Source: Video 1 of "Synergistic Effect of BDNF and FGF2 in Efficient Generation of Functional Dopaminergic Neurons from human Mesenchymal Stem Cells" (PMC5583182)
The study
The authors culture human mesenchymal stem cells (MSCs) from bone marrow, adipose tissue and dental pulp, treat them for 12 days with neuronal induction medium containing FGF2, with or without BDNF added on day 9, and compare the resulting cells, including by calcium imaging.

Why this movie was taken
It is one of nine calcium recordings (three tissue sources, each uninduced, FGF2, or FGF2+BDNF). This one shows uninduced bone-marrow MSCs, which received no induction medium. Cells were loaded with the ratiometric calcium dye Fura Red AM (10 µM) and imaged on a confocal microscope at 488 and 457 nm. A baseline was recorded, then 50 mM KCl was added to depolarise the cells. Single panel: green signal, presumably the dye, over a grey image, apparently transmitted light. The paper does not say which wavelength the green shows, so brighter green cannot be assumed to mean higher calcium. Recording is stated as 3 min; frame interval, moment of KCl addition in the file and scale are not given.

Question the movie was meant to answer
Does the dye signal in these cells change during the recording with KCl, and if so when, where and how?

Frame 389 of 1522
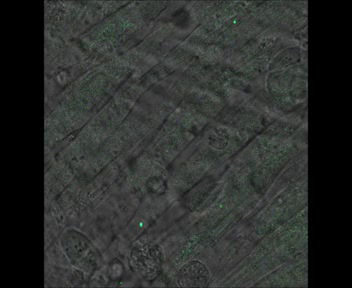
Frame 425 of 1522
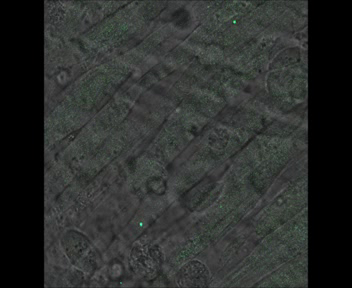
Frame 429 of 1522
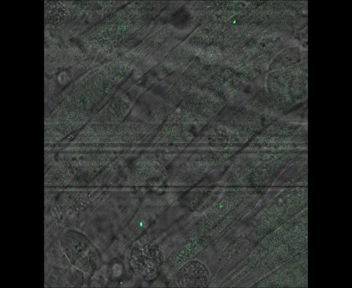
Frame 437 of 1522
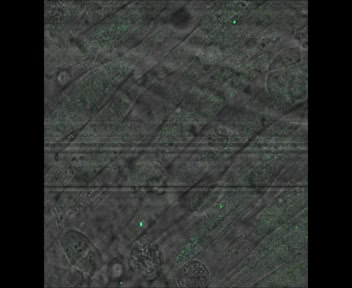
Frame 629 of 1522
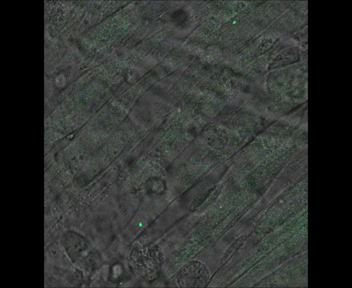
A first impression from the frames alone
The cells begin to draw in before their dye signal rises. Seen: the spindle-shaped cell is a wide oval against its neighbour in the disturbed scan. By about frames 478-522 it looks slimmer, and by 565 a clear strip lies beside it. The broad cells are not plainly brighter until about 565-629. Inference: if shape leads dye by several seconds, calcium-triggered contraction is a weaker explanation and volume loss or a mechanical pull a stronger one, with the dye rise following as the cytoplasm thickens and dye is concentrated. An early calcium signal hidden by the unknown wavelength would weaken this. The early slimming is small, so the order is moderately uncertain. The notes describe both changes but not their order.

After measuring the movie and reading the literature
Cell outlines move slightly before dye brightens
After potassium is added, some cell outlines in this movie start to move about 1.5 to 3 seconds before the dye brightens, but the gap is within error in most pairs, reverses by some measures, and comes with drift, probable refocusing and an early dye dip, so it does not show which change drives the other.

Uninduced marrow stem cells were filmed while potassium chloride was added. The first reader proposed that cells draw in first and brighten afterwards, and that this favours volume loss or pulling over calcium-triggered contraction.

The decisive tests cannot be run here: there is no z-stack, volume dye, osmotic control, mock addition or separate wavelength trace. What drives what is untested.

What is seen is modest. A lasting light step at frame 430 probably marks the addition. In 4 of 4 neighbouring pairs the edge onset precedes the dye onset, mostly by 2-3 s, but confidence intervals separate in 1 of 4, and in none once edges carry dye-like noise. The whole-image lead is about 1.5 s. Against it, mean dye departs before shape in one fit window, dye ties or leads at half change in three pairs, and first-pass fits partly reversed the order. Slimming at 478 is not measurable; the strip beside the central spindle opens by about 3 pixels between 496 and 598, and that spindle's dye does not change.

Drift and probably focus also change. The upper field slides from 481-505 and a bright speck from 514; later three of four specks fade and one brightens, while dye ends 30-40% lower in two regions and nearly doubled in several. That looks like a moving focal plane. But the quadrant with both spindles drifts less than 0.2 pixel until about 580 and the specks fade after 622, so the early gap is not explained by drift. Some local narrowing is probably real. Dye also dips slightly as early as the outlines move, which leaves an early calcium signal possible.

Other movies: whole-image shape change precedes dye-map change in 4 of 4 with one window and 3 of 4 with another, and precedes mean dye in 3 of 4. In fat-derived cells, width times brightness stays constant in 1 of 3; the other two do not fit simple concentration.

The paper's Figure 6 plots only a ratio, and the passages read mention neither shape nor focus. The nearest opened paper shows marrow-derived myofibroblast tissue shortening in 50 mM potassium chloride. Left as new is only a small, unproven order.

I conclude: a weak lead, about 45% likely to be mostly focus, field shift and unequal noise; volume loss 30%, contraction 15%, pull 10%. The first reader's inference is not supported. Brightness in the five movies examined should not be read as calcium without volume and focus controls.

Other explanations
1. Volume loss (hyperosmotic if KCl was added on top of HBSS) concentrating the dye: 0.3 as main cause. For: in 1 of 3 AD-MSC cells measured (lower cell) width falls 26 to 21.5 px over frames 265-500 while width x mean dye stays near 626-640. Against: the other 2 of 3 do not fit: the big cell gains 57% integrated dye by the end with 6% narrowing; the left cell narrows 15 to 13 px with integrated dye falling 276 to 254 and mean 18.4 to 19.5. Even the lower cell then falls to 356. In the main movie a near doubling exceeds what about 100 mOsm should give (inference), 2 regions end dimmer, and concentration predicts brightening with narrowing, not after. Tonicity is not in the passages read.
2. Calcium-triggered contraction with an early signal hidden by the dye: 0.15. For: a dye dip as early as the edges in both movies tested for it (2 of 2, main and BM FGF2+BDNF); Fura Red at 488 nm dims with calcium (established knowledge; green channel unknown). Marrow-derived myofibroblast tissue shortens in 50 mM KCl. Against: the main dip is only about 3% and could be focus; blue too weak for a ratio.
3. Mechanical pull: 0.1. For: the gap opens and the spindle narrows without dye change. Against: nothing isolates a pull.

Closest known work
Nearest opened: PMC6772000 (passages): human BM-MSC-derived myofibroblasts in collagen scaffolds shorten immediately after 0.05 M KCl, plateau about 1000 s. Same stimulus and cell source; differs in 3D tissue, myofibroblast state, and no dye timing. Left as new: only an unproven 1.5-3 s order of outline movement and dye rise in flat undifferentiated MSCs.
PMC10380586 (passages): corneal epithelial cells at about 450 mosmol/L shrink and show calcium transients; different stimulus and cell, and calcein fell rather than rose.
PMC5072694 (passages): Fura Red's excitation peak shifts with calcium.
PMC5583182 (source): same recordings, ratio only.
PMC7318612 (abstract opening only, checks, not opened): axial motion artefacts in mouse imaging.
Seven searches showed no paper on shape-before-dye order in KCl-treated MSCs.

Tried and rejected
Optical flow gave a spurious vortex in the upper-left cell after the illumination step. First hinge fits cut at 40% of change failed for rightbroad, tongue and spindle dye and several edges, and partly reversed the order; fixed windows with a bleaching term replaced them. This changes the answer, so window dependence is a real weakness. Tongue (463-472) and oval (454-463) edge onsets sit close to the frame-430 optical step and are not used in the pair count. A ratio from green and blue was rejected: blue is mostly 1-3 grey levels. Small early percentages of dye change are unreliable because of noise. A focus step at 430 as sole cause is unlikely since the main edges hold position until about 490, but a slow later shift is not excluded.

